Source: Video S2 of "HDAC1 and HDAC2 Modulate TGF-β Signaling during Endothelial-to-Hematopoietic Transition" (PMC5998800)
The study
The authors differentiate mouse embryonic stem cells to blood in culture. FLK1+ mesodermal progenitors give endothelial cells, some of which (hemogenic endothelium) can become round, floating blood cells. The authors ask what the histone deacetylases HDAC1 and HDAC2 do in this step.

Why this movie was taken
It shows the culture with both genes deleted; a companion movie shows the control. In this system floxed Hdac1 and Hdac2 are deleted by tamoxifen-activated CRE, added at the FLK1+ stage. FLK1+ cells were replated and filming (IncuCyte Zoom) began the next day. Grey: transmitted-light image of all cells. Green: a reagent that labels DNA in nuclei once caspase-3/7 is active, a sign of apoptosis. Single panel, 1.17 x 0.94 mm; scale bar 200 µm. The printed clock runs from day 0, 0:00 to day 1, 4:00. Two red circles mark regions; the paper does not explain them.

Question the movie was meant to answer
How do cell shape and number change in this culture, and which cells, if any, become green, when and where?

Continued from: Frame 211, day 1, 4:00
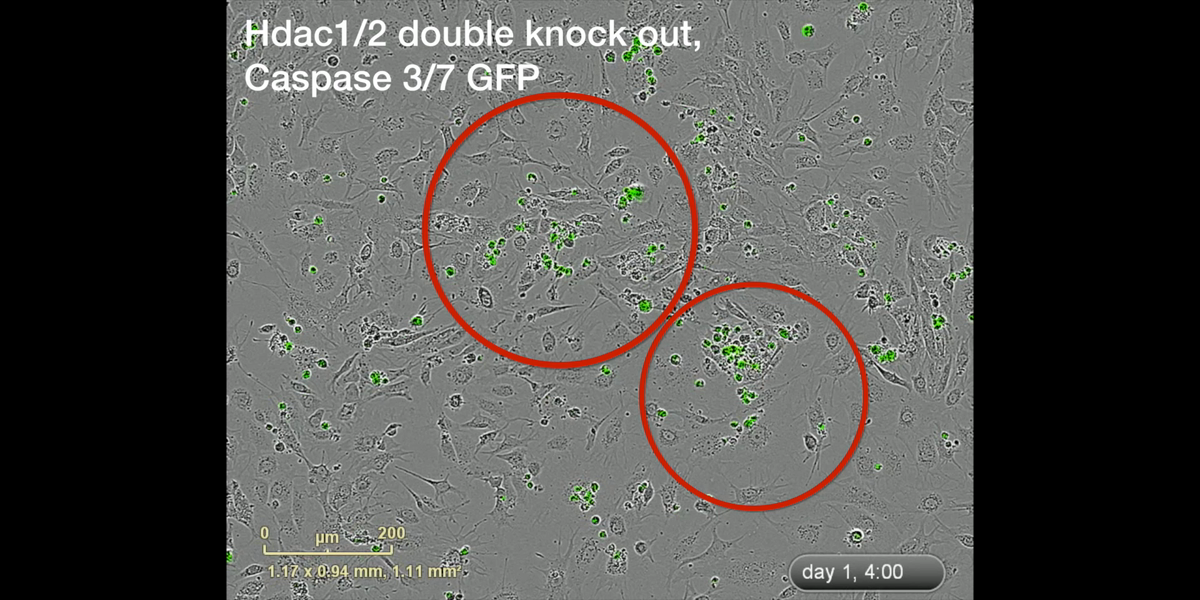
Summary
In this system, FLK1+ progenitors give adherent cells, and some hemogenic endothelial cells should round up and release as blood. This culture, labelled double knockout, stays adherent and motile, but apoptotic bodies accumulate among its rounded groups. At 0:00, spindle-shaped and flat cells dominate and caspase-3/7 marks only a handful of cells. Through 12:00, death stays scattered while unlabelled cells repeatedly round, cluster and re-spread or disperse, one central pair probably staying rounded for about four hours, so rounding is not by itself death or blood formation. By 14:00, the lower circle's cells have formed a whorl around a nearly unlabelled core, probably through adhesion and actomyosin tension. The outlined patch then shrinks from about 23,000 µm² to 6,000–7,000 µm² by day 1, 0:00 and stays near that size. From 18:00, labelled bodies become frequent among the rounded cells of both circles, and by 22:00 they pack the lower cluster's tip. By day 1, 4:00 they fill its core and dot the upper circle's centre, while many spread cells remain unlabelled. Some labelled bodies vanish between time points and one group site stays labelled from 18:00 to the end, so signal reflects death minus a variable loss.

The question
The movie answers partly. Cells shift between spindle, spread, clustered and rounded shapes, but no floating blood population appears; total cell number was not counted. Detected caspase-positive spots rise from about 5 (0:00) through 14 (4:00) and 33 (14:00) to 62 (22:00) and 106 (day 1, 4:00). At the end they are about twice as dense in the circles as outside, mainly as small round bodies in or beside rounded, granular groups; most spread cells stay unlabelled. Fragments inflate counts, merged clumps lower them, and individual cells were not tracked, so which cell type dies is unknown.

The companion movie labelled wild type differs most in its round cells: compact colonies of small, uniform, mostly unlabelled round cells grow in the circled regions, which the knockout never shows. Caspase signal rises there too, reaching about 6,000 µm² per mm² of field at 26 hours against about 13,500 here. With one field each, display settings unknown and no correction for cell number, this fits extra death without HDAC1/2 but does not prove it. The legend's "wild-type" conflicts with the label in the frames.

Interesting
1. The lower whorl assembles by 14:00, before its core fills with caspase signal at 28 hours. Organised cells may die selectively, or contraction may collect dying neighbours. The sequence is clear, the cause is not. In the wild-type movie a patch also tightens into a sharply bordered cluster with labelled bodies in or beside it, so this pattern alone is not a knockout effect. Track single cells in both genotypes using VE-cadherin and RUNX1 or GFI1 reporters with the caspase dye, with and without a myosin inhibitor.

2. Many spread cells remain unlabelled throughout. They may belong to a resistant lineage, such as smooth-muscle-like cells, retain HDAC protein, or have escaped deletion. Survival is well supported, its reason a guess. Stain the endpoint for HDAC1, HDAC2, endothelial and smooth-muscle markers, and genotype sorted labelled and unlabelled cells.

3. Granular, vacuole-like cells stay unlabelled while small labelled bodies sit against their edges (8:00, 18:00). Neighbours may be engulfing apoptotic bodies, which would lower the visible death count. Confidence is low, since contact is not uptake. Image with membrane and acid-sensitive dyes at minute intervals, and block phosphatidylserine recognition.

